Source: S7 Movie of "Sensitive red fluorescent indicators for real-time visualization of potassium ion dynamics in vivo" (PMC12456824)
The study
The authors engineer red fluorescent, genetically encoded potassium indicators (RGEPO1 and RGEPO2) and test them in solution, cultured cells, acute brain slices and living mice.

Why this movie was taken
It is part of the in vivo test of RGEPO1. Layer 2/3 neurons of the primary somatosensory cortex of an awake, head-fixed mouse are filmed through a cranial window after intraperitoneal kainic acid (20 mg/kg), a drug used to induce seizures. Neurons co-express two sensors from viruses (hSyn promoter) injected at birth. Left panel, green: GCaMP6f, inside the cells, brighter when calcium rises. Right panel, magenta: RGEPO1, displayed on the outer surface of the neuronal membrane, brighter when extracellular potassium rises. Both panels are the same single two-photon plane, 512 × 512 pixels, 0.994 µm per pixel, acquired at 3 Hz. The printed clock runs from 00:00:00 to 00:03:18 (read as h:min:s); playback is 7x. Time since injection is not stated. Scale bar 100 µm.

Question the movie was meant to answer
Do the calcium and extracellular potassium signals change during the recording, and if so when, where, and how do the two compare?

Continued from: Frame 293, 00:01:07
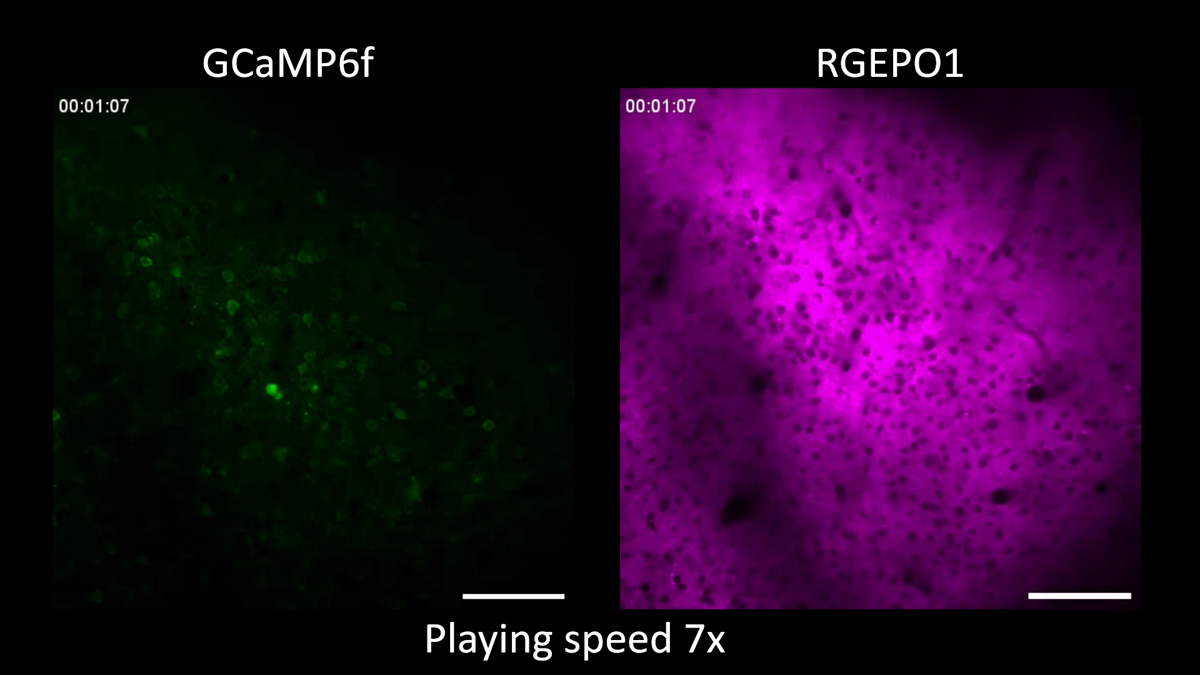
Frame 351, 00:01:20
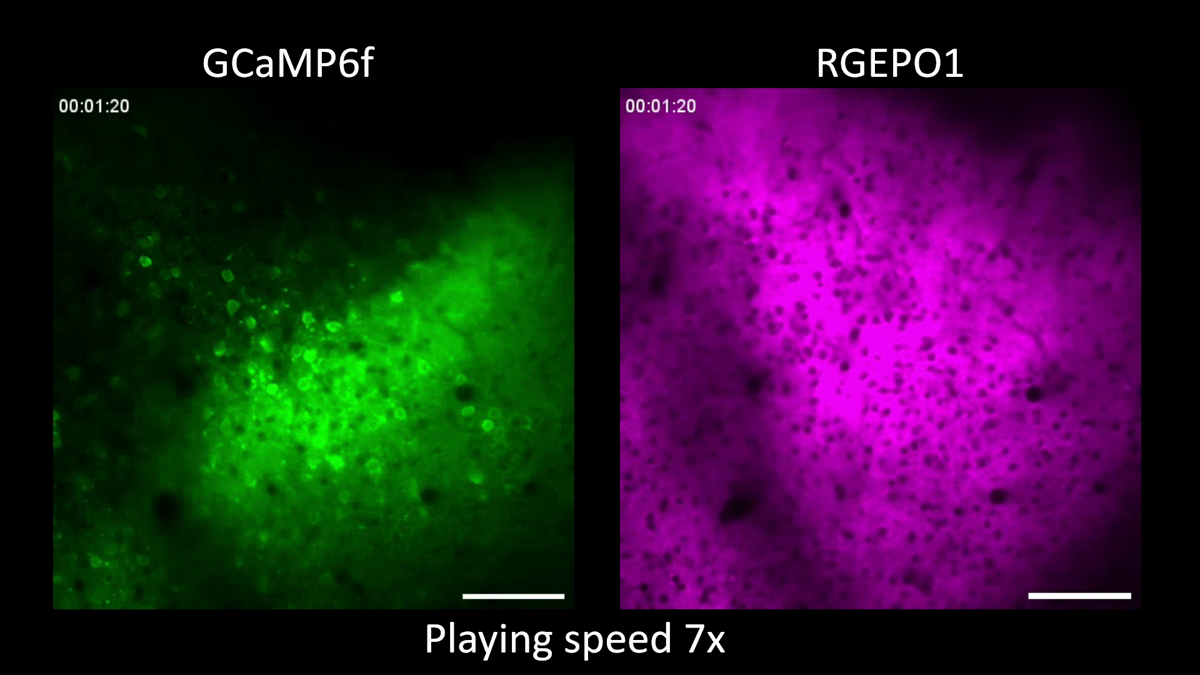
A slow wave of strong activation now sweeps into the quiet cortex, the first event here with a clear front, and extracellular potassium rises with it. A few somata on the entry side brighten by 13-16 s past the minute. By 1:16 GCaMP6f rises in the neuropil at the edge of the field on the side away from the larger vessels' dark band, and by 1:20 it reaches the central patch, moving at about 50 µm/s. That is far slower than conducted action potentials, and slower than a seizure front measured at 421 µm/s in awake mice, but close to the 68 µm/s of a terminal spreading wave in that same example (PMC10809036). It suits spreading depolarization.

Behind the front many somata appear as dark spots in bright neuropil, so dendrites and axons probably carry much of the calcium load. Scattered somata 100-200 µm ahead of it also brighten, so some cells are excited, probably through synapses, before the wave reaches them.

RGEPO1 brightens from about 1:16 on the entry side, by some 20-30%, in a front that travels with the calcium or slightly ahead of it. Active somata that brighten strongly in GCaMP6f show no matching RGEPO1 signal, so bleed-through is unlikely. Potassium is probably pouring out of the depolarizing cells faster than pumps and astrocytes can remove it.

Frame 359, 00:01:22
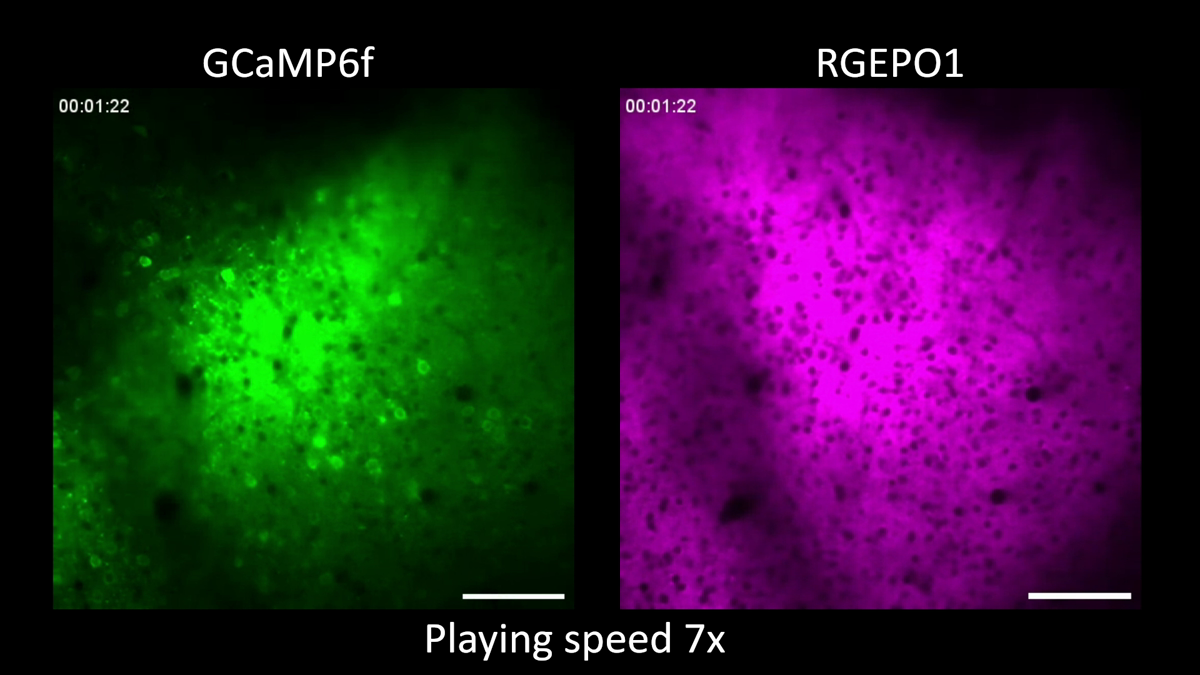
The wave keeps advancing across the central patch, away from where it entered, and now has a retreating back as well as a leading front. The front moves roughly 100 µm in about 2 s, matching the earlier ~50 µm/s. Small processes and somata light up ahead of the dense neuropil rise. One neuron that was a thin ring becomes almost solidly bright, probably because its calcium load is now very high. Behind the front, GCaMP6f falls in the entry-side neuropil and several rings there fade, but calcium stays several times above its level before the wave, so those cells have passed their peak rather than recovered. Tissue across the dark vessel band also brightens as the same oblique front reaches it, so it need not be a second site of recruitment.

Extracellular potassium moves with the wave. RGEPO1 now brightens across the central patch and toward the vessel band, while on the entry side it is already slipping back from its first crest. This coupled, slowly moving rise favours spreading depolarization. The near-saturated display in the middle of the patch hides the size of the potassium rise there.

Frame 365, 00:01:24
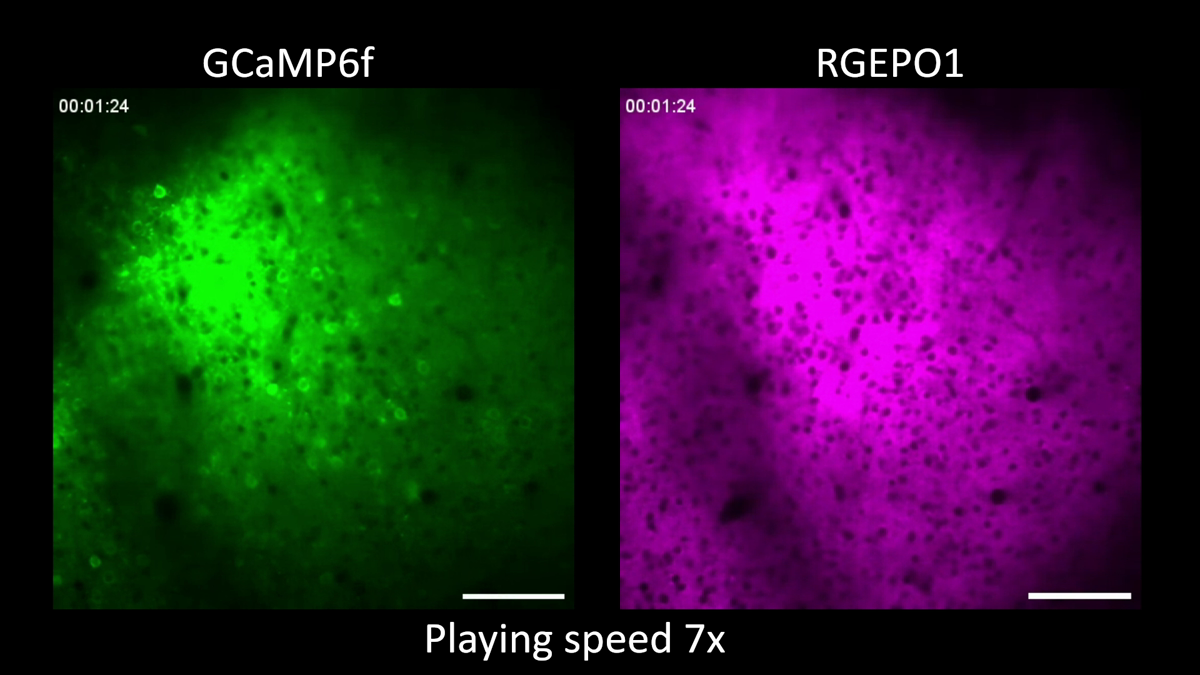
The calcium wave keeps rolling into quiet tissue, toward the corner opposite its entry. The GCaMP6f front still moves at roughly 50 µm/s. Recruitment ahead of it is cell by cell: fine bright processes appear first, a nearly invisible soma becomes a bright ring, and the solidly bright neuron of 1:22 is swallowed by the rising neuropil. This steady order suggests each patch excites the next, through released potassium and glutamate or synapses.

Behind, the neuropil around the central vessel, brightest at 1:22, has dimmed, and rings on the trailing flank fade. Entry-side calcium still holds about half its peak, well above its level before the wave, so only the crest is brief and the tissue has not recovered. The moderate signal beyond the vessel band is the flank of the same front, not a second focus.

RGEPO1's crest advances with the front, reaching the far flanks, while the entry side has lost most of its first rise. Potassium that crests and partly falls within seconds shows that the sensor can follow changes this fast. It also suggests quick early uptake, probably by astrocytes and pumps, perhaps helped by fading release.

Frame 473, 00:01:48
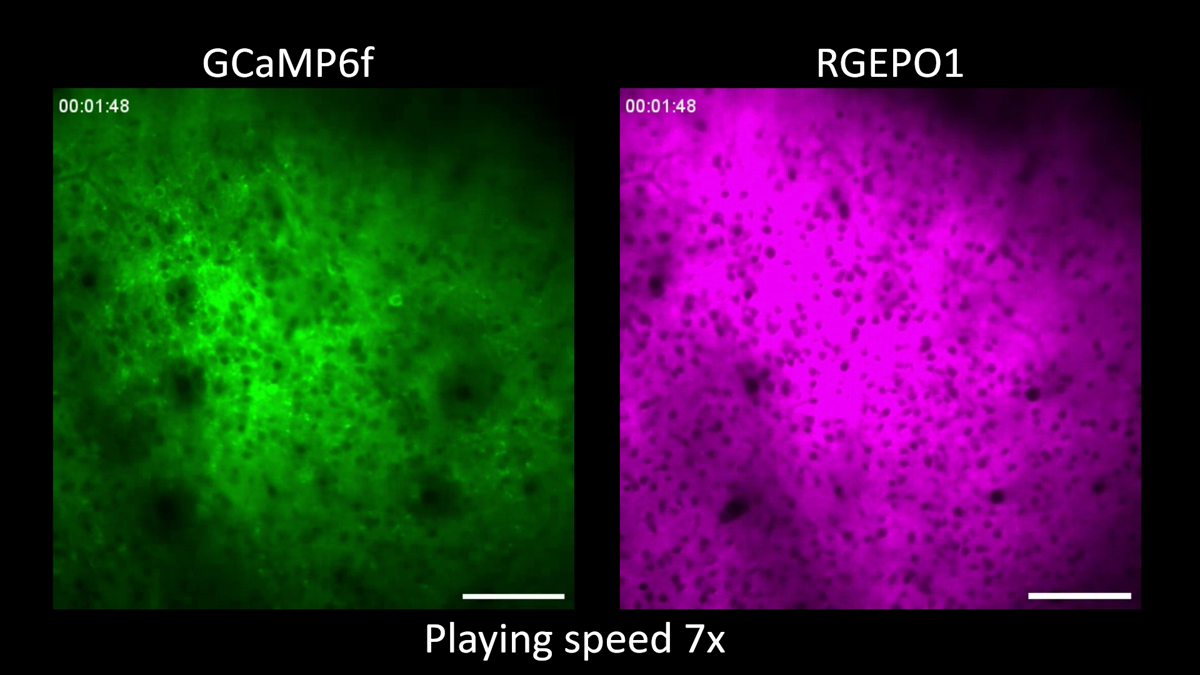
The calcium wave's crest leaves this patch, and a slower, broader state follows it. By 1:28 the strongest GCaMP6f signal persists only in the corner beyond the advancing edge, and by 1:32 it is gone, though neuropil calcium has fallen only to about half its peak. From about 1:31 it climbs again for over 10 s, with no clear front, while most somata stay dark and fine bright puncta appear, probably boutons or swollen dendritic segments.

RGEPO1, after dipping behind the wave, rises again over tens of seconds to well above the wave's crest, earliest and most visibly toward the dark vessel band. At each place it turns up a few seconds before calcium does. Raised potassium could therefore be depolarizing axons and dendrites and driving this second calcium rise, though the order does not prove cause.

The vessels respond too. A penetrating vessel on the entry side narrows from about 16 to 12 µm as the wave passes and stays narrow, and a larger one in the dark band also narrows. In awake mice, penetrating arterioles constrict in the same way during spreading depolarization (PMC6594042). The dark halos around vessels in GCaMP6f are therefore not simply wider lumina; the nearest neuropil may be clearing calcium first. Soma shadows slide by 2-3 µm, so slight tissue swelling or movement is likely.

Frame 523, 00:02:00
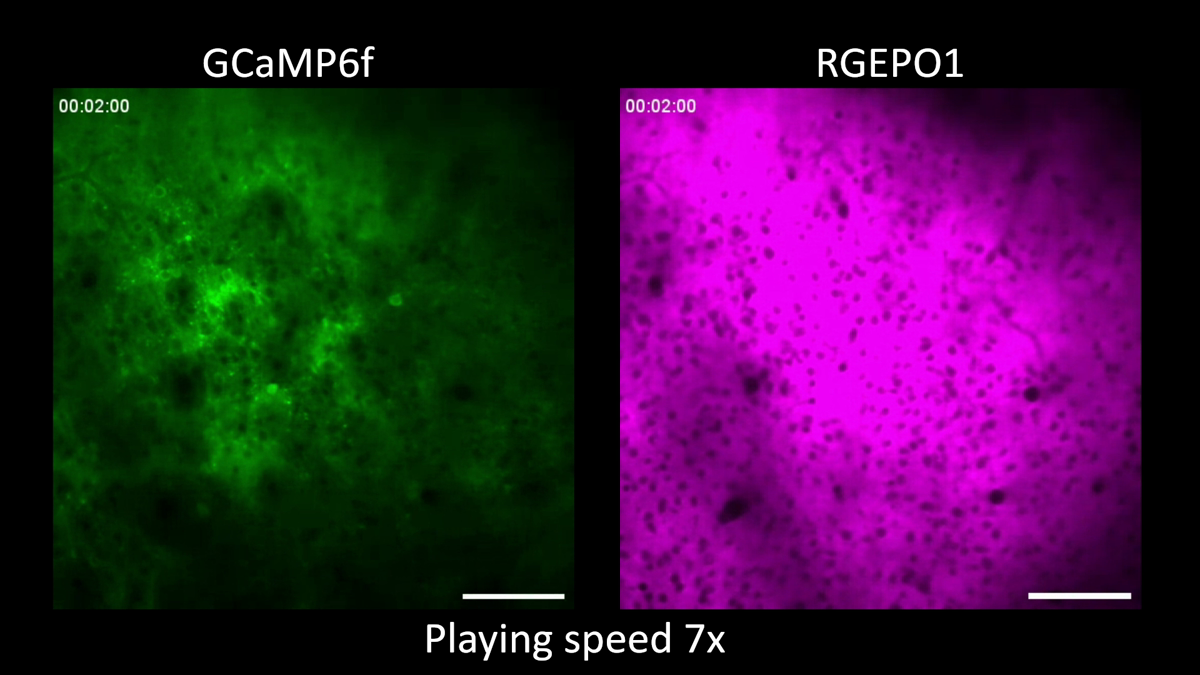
Neuronal calcium now retreats while extracellular potassium stays high, so the two signals come apart. GCaMP6f falls first and furthest on the side where the wave entered and around the dark vessel band, and least toward the corner where it left, so recovery follows roughly the order of recruitment. The central patch breaks into islands, most visibly from 1:56 to 2:00. A few puncta, a ring-shaped soma and one newly distinct soma stay bright, so individual cells still hold calcium. By now the tissue's calcium has been high for tens of seconds, close to the roughly 50 s reported for spreading depolarization in mice (PMC8047013).

RGEPO1 does not follow: it keeps rising slowly over most of the field, including tissue where calcium has fallen most. This weakens the idea that raised potassium alone sustains the neuropil calcium. Terminals and dendrites are probably losing excitatory drive, or entering depolarization block, and extruding calcium, while potassium clearance lags; narrowed vessels could slow the pumps by limiting oxygen. Slow sensor recovery is a poor explanation, because RGEPO1 fell within seconds behind the wave.

Soma shadows in RGEPO1 continue to slide sideways by a few micrometres, so tissue movement could contribute to local GCaMP6f losses, but not to so ordered a retreat.

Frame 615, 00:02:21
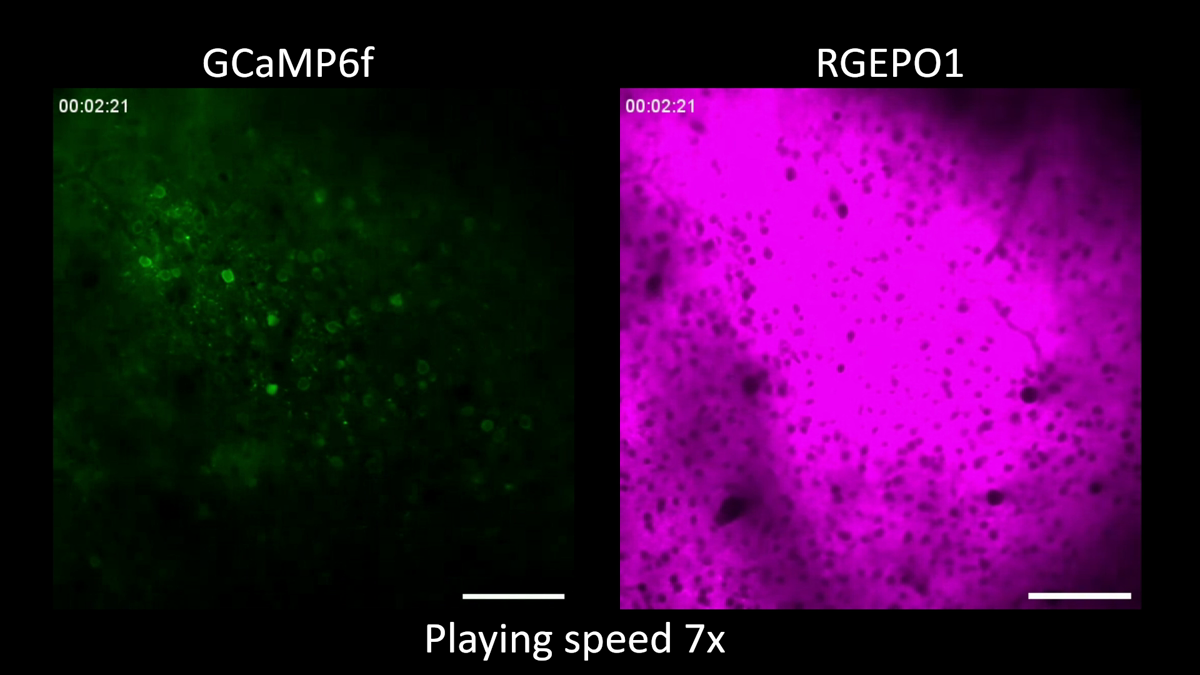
The tissue settles into a state of low neuropil calcium with high extracellular potassium, widening the split seen at 2:00. GCaMP6f fades steadily over about 20 s: the last bright islands dissolve by roughly 2:11, leaving scattered somata and puncta. Axons and dendrites are probably losing synaptic drive, through depolarization block or inhibition, and extruding their calcium.

Some neurons keep their calcium longer. One in the central island stays bright as its surroundings fade, and others become distinct from about 2:07. Fading haze unmasks many of these rings, so few need be newly active; soma shadows in RGEPO1 have now slid by about 5 µm over much of the patch, so tissue swelling or movement may also have brought slightly different cells into the plane.

RGEPO1 brightens further, typically to about 1.8 times its starting level where the display is not saturated, and its saturated zone spreads. Potassium is therefore probably still accumulating without matching calcium activity, as impaired pumping, astrocytic redistribution, a shrunken extracellular space or efflux from depolarized cells could allow. Saturation hides its true course in the centre.

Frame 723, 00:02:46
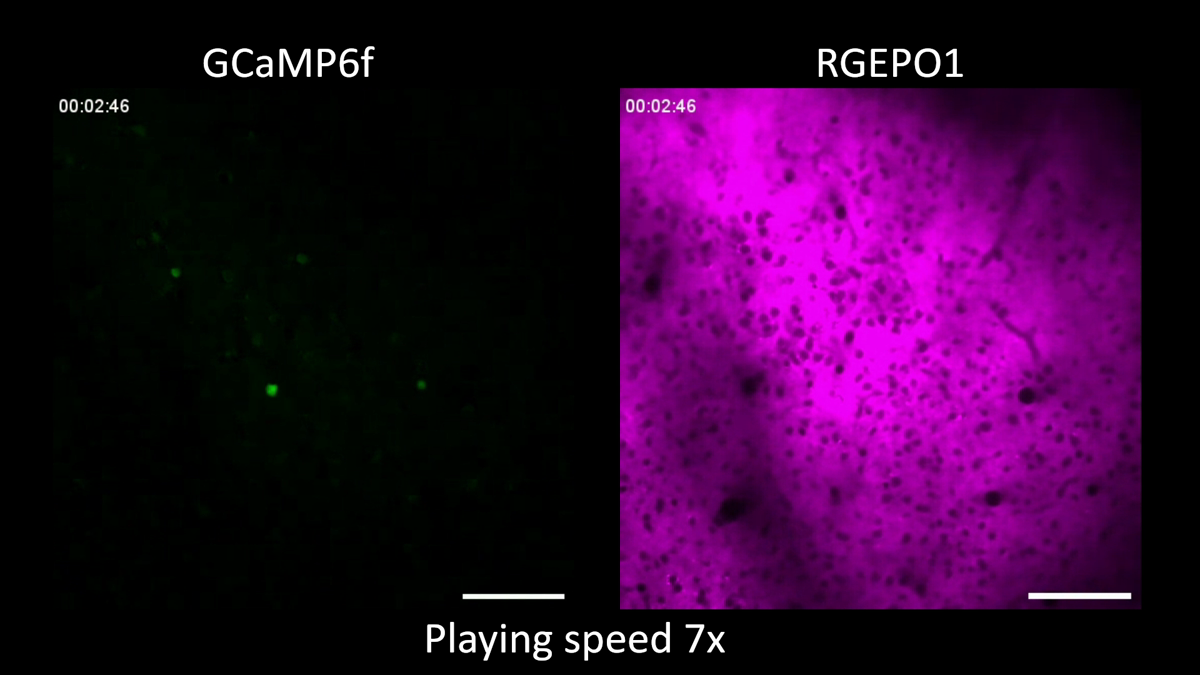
Extracellular potassium now appears to be clearing, while the neurons fall nearly silent. RGEPO1 holds near its peak until about 2:25, then declines over the next 20 s. The saturated zone shrinks from its flanks, and cell-body shadows reappear in the central patch. With little new release, Na⁺/K⁺-ATPase and astrocytic uptake are probably catching up. Potassium turns down only after most neuropil calcium has gone, so its slow phase lags on recovery, unlike the fast crest that moved with the wave. The remaining saturation hides the centre's true level.

GCaMP6f fades in the neuropil first; one cluster of ringed somata lasts until about 2:34. By 2:46 the tissue is darker than at the start, with only a few compact somata visible. This fits the silence that follows spreading depolarization, which in other work lasts more than a minute (PMC8044138), or post-seizure depression. Soma shadows now sit about 7 µm from their starting positions and some vessels look different, so the plane has not simply returned; that displacement, or acidification, may deepen the dimming. The brightest holdout persists throughout, suggesting strong expression with sensor in its nucleus, or sustained high calcium.

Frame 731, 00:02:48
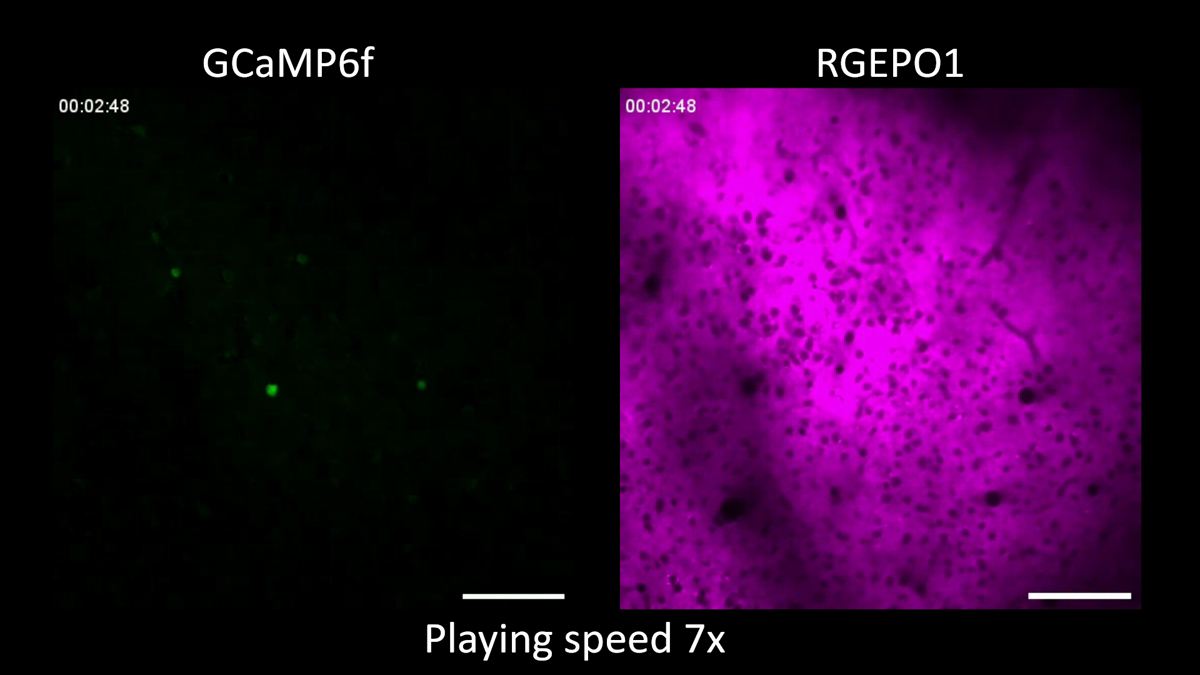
The tissue stays in its quiet, recovering state, and little changes in under 2 s. RGEPO1 dims at most very slightly, with the saturated zone's flanks thinning a little and the cell-body shadows in the central patch a touch crisper. Taken alone this is close to flicker, but it runs in the same direction as the decline since about 2:25, so pumps and astrocytes are probably still drawing extracellular potassium down gradually. A process lasting tens of seconds should barely move in this time, and the still-saturated centre could hide part of the fall.

GCaMP6f shows no new firing: the neuropil stays dark and the same few compact somata remain, the faintest perhaps fading further. Their near-constant brightness, with no flickering transients, makes strong expression or sensor-filled nuclei somewhat likelier than ongoing bursts, although steadily high calcium in stressed cells would look the same.

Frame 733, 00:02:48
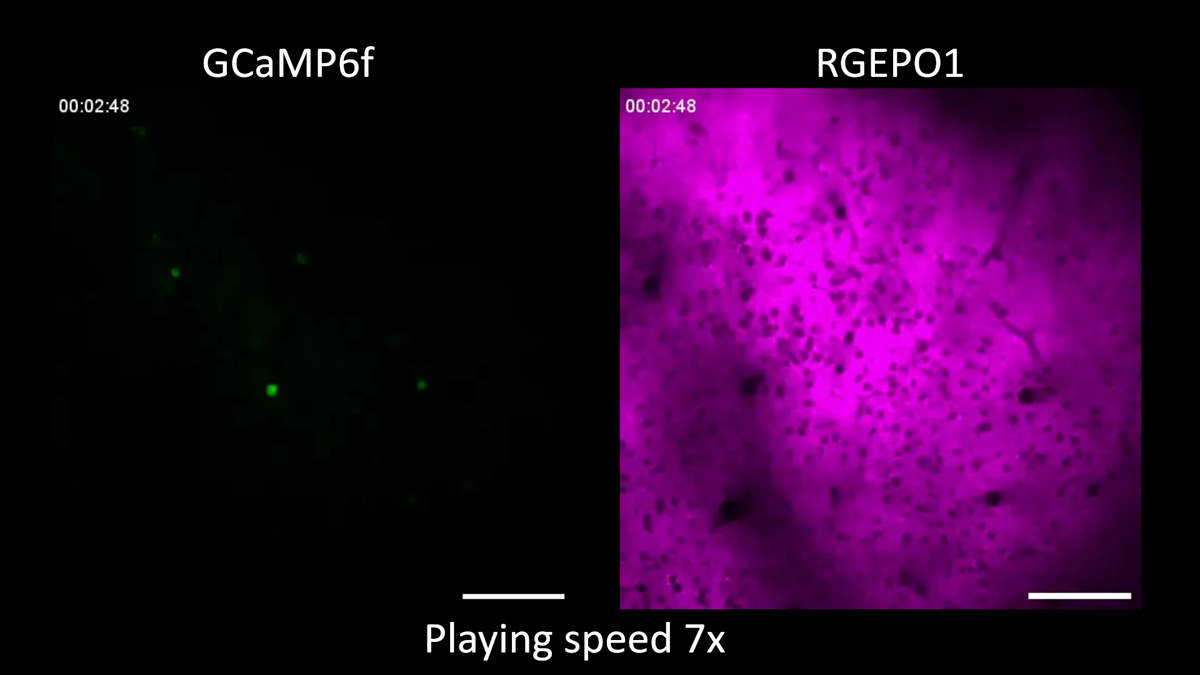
The tissue does not visibly change state within this same second: the neurons remain nearly silent and extracellular potassium remains raised in the central patch. GCaMP6f shows the same few compact somata in dark neuropil. The brightest ones hold steady and one or two of the faintest dim slightly, which is no more than flicker, so no neuron has resumed visible firing.

RGEPO1 looks a little dimmer on the flank away from the dark vessel band, and soma shadows there soften, while the centre stays saturated. The direction fits continuing clearance by pumps and astrocytes, but a step this abrupt, blurring fine detail at the same time, is more likely image compression than potassium leaving the tissue. It therefore adds nothing to the gradual decline seen since about 2:25, whose pace can only be judged over many seconds.

